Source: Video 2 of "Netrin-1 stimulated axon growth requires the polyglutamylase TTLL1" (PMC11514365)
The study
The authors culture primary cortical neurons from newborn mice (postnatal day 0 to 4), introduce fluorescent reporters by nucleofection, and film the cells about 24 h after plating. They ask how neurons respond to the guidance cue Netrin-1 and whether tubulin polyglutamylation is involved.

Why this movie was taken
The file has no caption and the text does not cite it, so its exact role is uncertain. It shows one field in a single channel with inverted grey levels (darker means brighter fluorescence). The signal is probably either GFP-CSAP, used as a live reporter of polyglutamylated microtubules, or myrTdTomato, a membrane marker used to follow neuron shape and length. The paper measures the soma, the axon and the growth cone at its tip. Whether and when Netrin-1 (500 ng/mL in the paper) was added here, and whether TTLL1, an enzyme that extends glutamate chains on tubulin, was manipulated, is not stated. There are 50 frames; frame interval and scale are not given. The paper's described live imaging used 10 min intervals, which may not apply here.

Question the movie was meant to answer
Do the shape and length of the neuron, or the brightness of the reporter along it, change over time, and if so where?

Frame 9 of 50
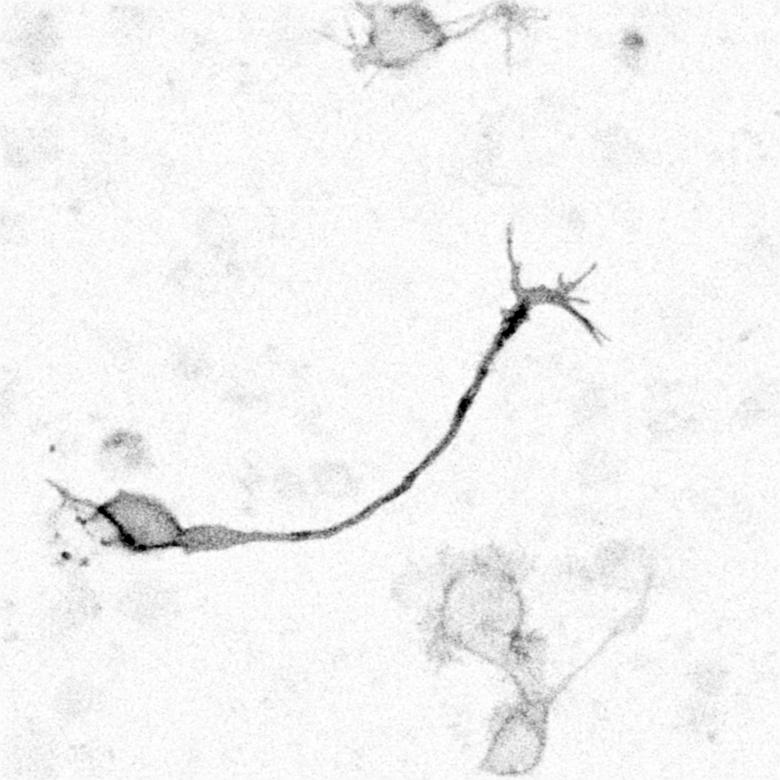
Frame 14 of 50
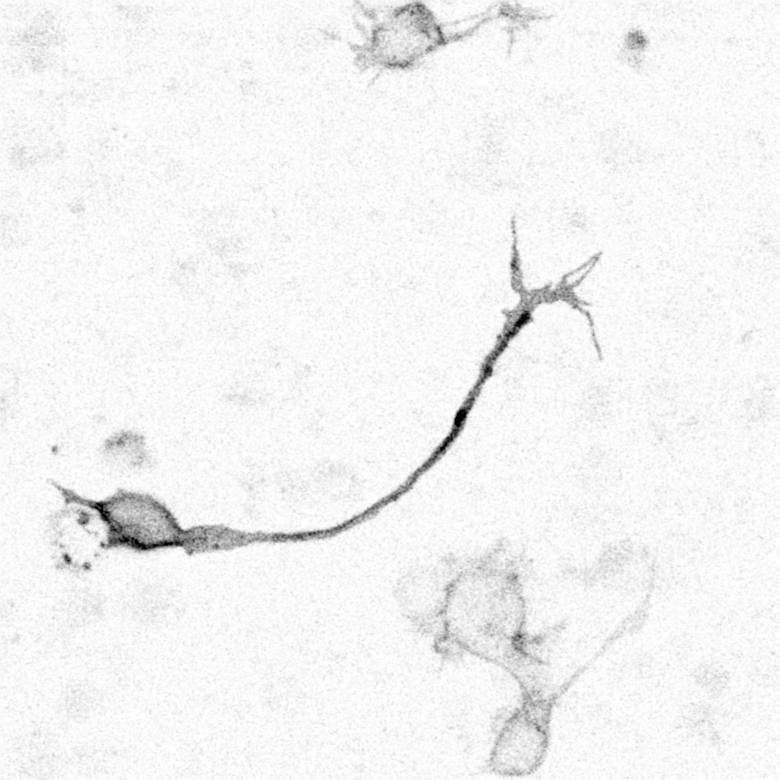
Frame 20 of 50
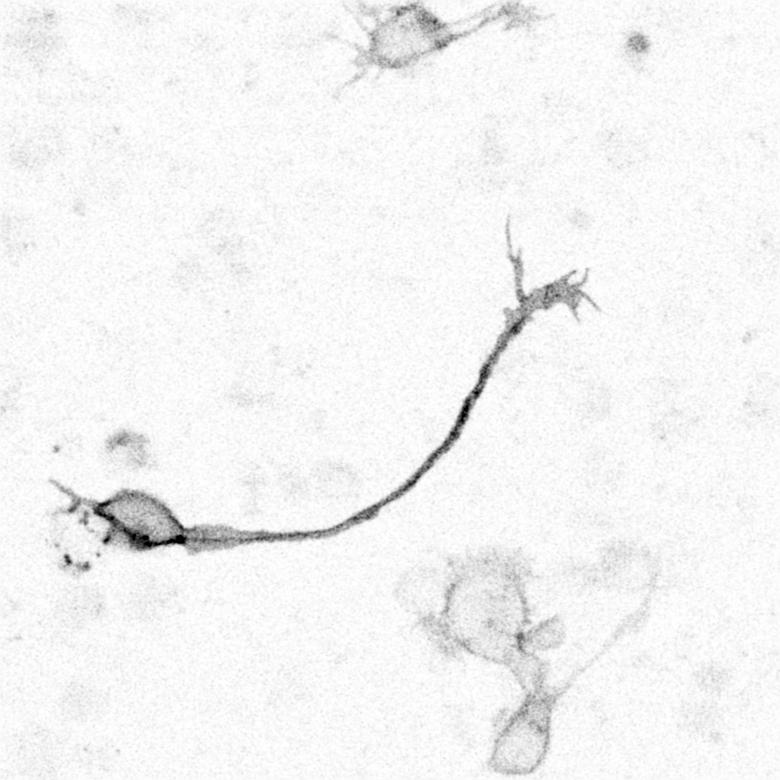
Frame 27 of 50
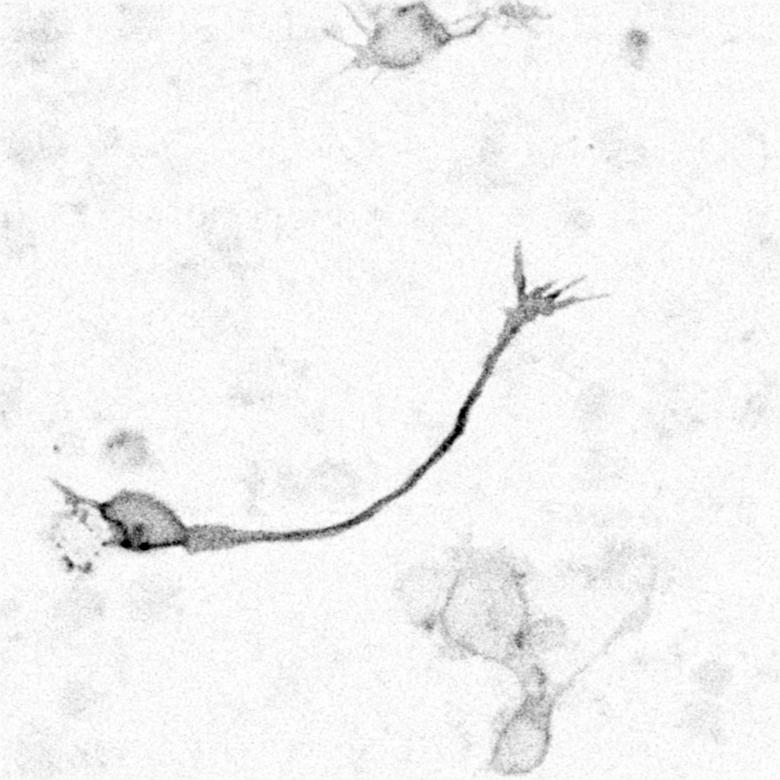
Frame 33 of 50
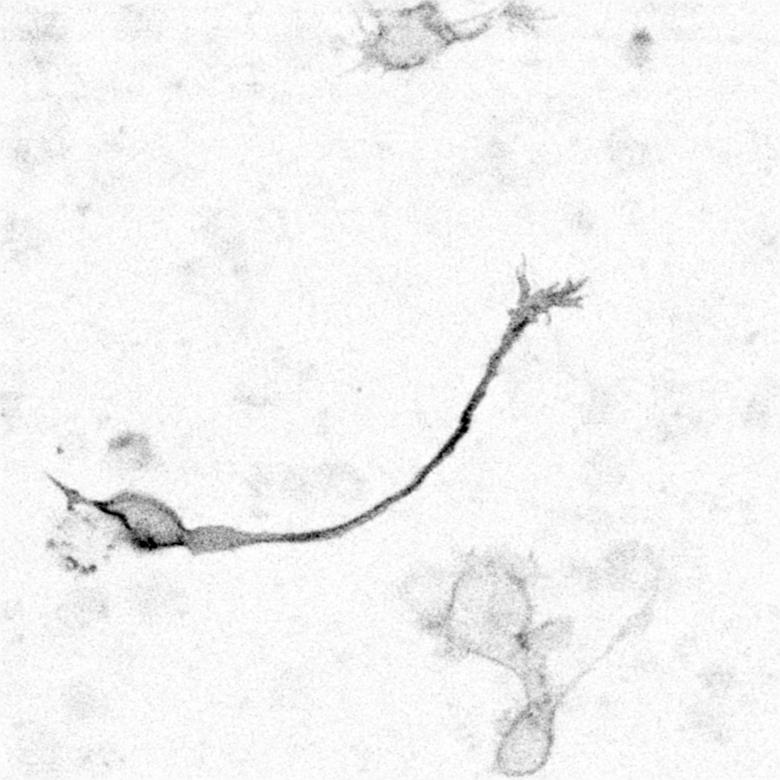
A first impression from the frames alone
Dense reporter parks at a sharpening bend, then leaves toward the soma as the kink eases. Frames: a dense swelling condenses in the distal shaft by frame 9. It stays near the same site to about frame 39, while the shaft there becomes visibly kinked (clearest in frames 24-33). By frames 40-45 the dense signal lies nearer the soma and the original site is paler and straighter. Established knowledge: axonal membrane and organelles can stall and later move retrogradely, and local tension or compression can deform a shaft. Inference: the kink and the pool may be one mechanical event, such as a local adhesion or microtubule buckle that traps cargo and frees it on relaxing. The notes treat the pool mainly as cargo; the new point is its coupling to shaft shape. Alternatively, the kink tilts or thickens the shaft and so looks denser.

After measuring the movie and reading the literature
Bright axon patch pauses at an existing bend
In one filmed mouse neuron, a bright patch of a probable microtubule-modification reporter shifted a short way toward the cell body, stayed for about 30 frames at a bend that was already there, then partly faded and partly moved on; whether the bend held it is not known.

What is missing comes first. There is one event in one axon, one fluorescence channel, no frame interval, no volume or tubulin marker and no inhibitor, so cause and mechanism are untested. The only other movie is apparently the same cell.

The patch is seen. On a fixed midline a dense spot lies at s 267-278 in frames 1-8, shifts to s 250 by frames 10-12 and stays within 241-258 until frame 39. Signal there rises 35% by frames 21-33 and then falls below its start, while a control stretch of shaft stays flat, so bleaching and gain changes do not explain it. Its origin in the growth cone is not shown: the growth cone dims much more than the patch gains.

The bend was not created by the patch. It is present in frames 1-8 at about 25 degrees, and Video_1 shows a similar though shallower and slightly displaced bend. The kink is largest, about 32 degrees, in frames 21-33 and then returns. Nine of nine tracing settings agree and artificial brightening does not create it.

Departure is mixed. In frames 31-37 about a fifth of the local signal vanishes without appearing nearer the soma. In frames 38-42 the site dims while signal 50-60 px closer to the soma rises, covering roughly two thirds of the loss, and a spot is seen moving. The kink had eased at frame 34, about five frames earlier.

Coupling is undecided. Kink and density correlate at about 0.5, significant by a lenient block permutation. Against this, circular-shift tests are not significant (p=0.10 and 0.26), frame-to-frame changes do not correlate, the fixed-site bend is uncorrelated (p=0.11) and deepens about 12 frames after the patch parks, and correlations as large, of either sign, occur at other windows.

The source paper's Fig 1F shows apparently this neuron as GFP-CSAP before and after Netrin-1, so the signal is probably a reporter of polyglutamylated microtubules, although filopodia also light up. The paper reports the average axonal rise and no growth-cone change, but in what I read not this patch or bend.

The nearest paper opened describes retrograde microtubule flow with density cycles; others describe cargo caught in buckled dendritic microtubules and dense bulbs in withdrawing neurites. What remains as new is one patch dwelling at an existing bend with a small reversible deepening.

Verdict: a real patch that dwells and then partly moves toward the soma, at an existing bend. That the kink traps and releases it is unlikely on present evidence, though not excluded.

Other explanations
1. Reporter binding rises and falls in place (local polyglutamylation). For: paper reports a Netrin-1 axonal GFP-CSAP rise; loss in frames 31-37 is in place. Against: displacement in frames 8-12 and 39-43. About 20%.
2. Thicker or tilted shaft looks denser. For: width rises about 10% and no volume marker exists. Against: integrated signal rises 35% above frames 1-8. About 15%.
3. Imaging artefact. Against: no duplicated frames, drift of a few pixels, control shaft flat. For: clipping of the core. Under 5%.
Variants of the coupling, not exclusive of the above: a microtubule buckle or loop inside the shaft is unresolved at this magnification; unrelated slow shape change is supported by the circular-shift tests and by equally large correlations at patch-free windows. A fainter, later signal near the other strong bend at s 71 (frames about 37-45) went with a negative, not positive, correlation of kink and signal there (rho -0.57); the strong bend at s 160 held no comparable patch.

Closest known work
Nearest: PMC9635824 (passages opened): microtubule array flows retrogradely in developing neurites, driving microtubule density cycles. Same: retrograde movement of microtubule-related density. Differs: whole array, photoconverted tubulin, slow in axons; no bend in passages read.
PMC5399302 (passages opened): buckled and looped microtubules trap cargo at dendrite tips of C. elegans dynein mutants. Same: deformation with accumulation. Differs: mutant, dendrite, no release.
PMC3705140 (passages opened): growth-cone collapse, dense microtubule bulb moves toward the soma. Differs: tip bulb in a withdrawing NG108-15 neurite; here path length between fixed ends stays 350-355 px.
PMC7563147 (passages opened): review citing Wang et al. 2020 (not opened) on radial actomyosin contractility and axonal trafficking. Differs: calibre, not bending.
PMC11514365 (source, opened).
Left as new: one patch dwelling at a pre-existing bend with a slight, reversible deepening; no causal link shown.

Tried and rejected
Free-endpoint tracing gave lengths of 345-445 px; replaced by a fixed midline with per-frame offsets. Patch centroid was undefined in later frames and that script stopped; replaced by brightest point. Kink repeated with binarised and adaptive masks and synthetic brightening.
Growth cone as source: its signal falls 271 to 132 and the neck 100 to 70, while the patch region gains only 110 to 144 before ending at 80; neighbouring cells fall 305 to 261 and the soma is flat. Most of the lost growth-cone signal is therefore unaccounted for (bleaching, shape or focus), and export into the patch is not shown.
Continuity of Video_1 into Video_2 could not be fixed by registration (error 0.61-0.67). Trap-and-release rejected as the leading account for the reasons above.

